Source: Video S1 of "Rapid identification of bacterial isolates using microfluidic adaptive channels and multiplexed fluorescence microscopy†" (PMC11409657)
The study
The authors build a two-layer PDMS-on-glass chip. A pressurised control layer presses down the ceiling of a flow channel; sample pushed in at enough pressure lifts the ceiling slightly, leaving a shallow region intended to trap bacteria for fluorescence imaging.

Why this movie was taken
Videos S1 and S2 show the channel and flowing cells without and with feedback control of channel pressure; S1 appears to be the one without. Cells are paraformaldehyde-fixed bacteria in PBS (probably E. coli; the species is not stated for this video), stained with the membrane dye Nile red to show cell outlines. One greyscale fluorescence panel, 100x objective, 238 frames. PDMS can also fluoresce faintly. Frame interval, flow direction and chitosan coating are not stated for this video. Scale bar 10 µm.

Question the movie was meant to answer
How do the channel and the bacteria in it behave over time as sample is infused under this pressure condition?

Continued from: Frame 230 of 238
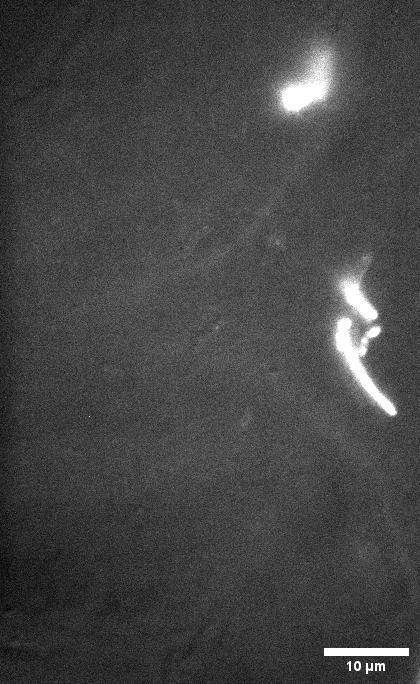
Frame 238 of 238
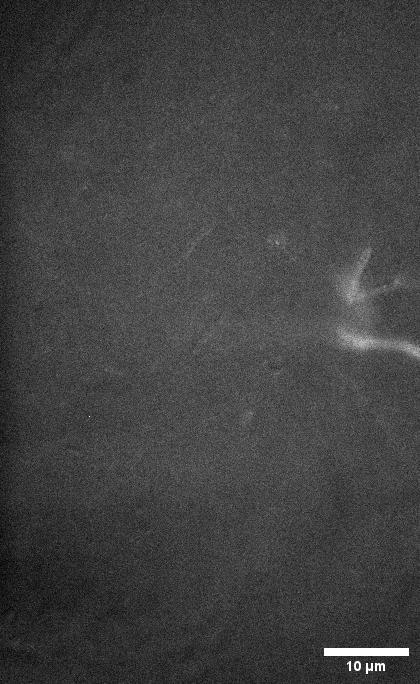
This stretch of the channel ends by losing nearly all its trapped fixed bacteria, so even the catching site no longer holds most arrivals. At frame 232 the 12 µm body straightens and slides a few micrometres further in. By 233 it, the upper cells and the beaded fragment have gone, while the half-blurred rod has swung toward the right. Losses at separate sites fit another flow surge or ceiling lift. A saturated body stands at the far edge at 233–234 and another at 236, so cells or debris from here now travel at least that far.

By 234 the rod is replaced by a broad blur that lingers and fades. A sharper upper tip, probably the end of the bleached chain, and a thin strand beside it remain, so this is probably a cell tipped into a deeper gap rather than a focus shift. Another blurred cell or clump stays at upper right from 231 to 236.

Cells still pass: tracks curve toward the lower right at 235 and 236, and at 238 a bright streak or newly lodged body meets the blur. The shallow zone that caught cells has probably retreated to the far edge of the field or beyond it. The channel thus never settled into stable, single-layer trapping here, as expected if its height was unregulated, although the movie shows no pressure readout.

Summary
Fixed, Nile red-stained bacteria cannot swim or divide, so flow, walls and collisions must move them, while the flexible ceiling probably sets how tightly each is held. Frames 1–94 show no recognisable cell, so the ceiling was either down or the gap open but empty. One bacterium enters at frame 95, rests flat from 98 and has almost faded by 144; another arrives at 145. From 162 cells collect quickly, reaching roughly fifteen by 179. They enter from one side and stop along a line, probably where the gap narrows to about a cell's width. Until about 216 they arrive, turn, pile up and leave in bursts, as at 190, while some neighbours hold still and dim, mainly through probable bleaching. In the middle of the field, the stopping line moves about 18 µm deeper, from the first cell to the last frames. Cells and chains blur at one end while the other stays sharp (195–206, 210–212), the ceiling's relief blurs and the glow rises there, which together suggest a lifting ceiling. Tracks (177, 183 onward) mark cells carried past mid-exposure, and from 203 they show the flow dividing around the shallowest stretch. Most cells are gone by 233, leaving blurred remnants and a bright streak or body at 238.

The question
Under this condition the channel changes from empty (1–94) through sparse (95–161) to crowded (179), then loses nearly all its cells by 238. Bacteria do lie flat and in focus, but usually only temporarily, because the place where the gap fits one cell keeps moving deeper. Trapping is therefore unstable. A gap that grows under steady infusion fits an unregulated pressure, and PDMS channels are known to widen under pressure as their walls yield [PMC10673418]. A companion movie of apparently the same site differs: across 445 frames, cells build up along a nearly fixed line, bleached residents often stay, and the glow keeps falling. It is probably the feedback case, though neither file is labelled. The cause is inferred, because no pressure, ceiling height or frame interval is shown, and changing cell supply, adhesion or some focus drift could contribute.

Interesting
1. Several long bodies look like chains. One splits at 189, and another shows constrictions as it dims (193–213). The cells may have failed to separate after division, or fixation may have stuck them together. I am fairly confident about chains, unsure why. Imaging the culture before and after fixation, with DNA and cell-wall stains, would tell.

2. Dim cells sometimes keep a bright pole or spots (190, 204). These could be membrane folds, lipid-rich sites or stuck dye; tilt could also brighten one pole. Confidence is low. Z-stacks with a second membrane dye, in live and fixed cells, would test this.

3. Lodged cells seem to catch newcomers (186–187, 197, 224–230), as in early clogging. The moving line suggests that gap height decides where they stop, and that residents add to the obstruction. I am moderately confident of this, but sticky surfaces could contribute. Compare cells with similar-sized inert rods on coated and uncoated glass, while mapping gap height with a dye in the fluid.

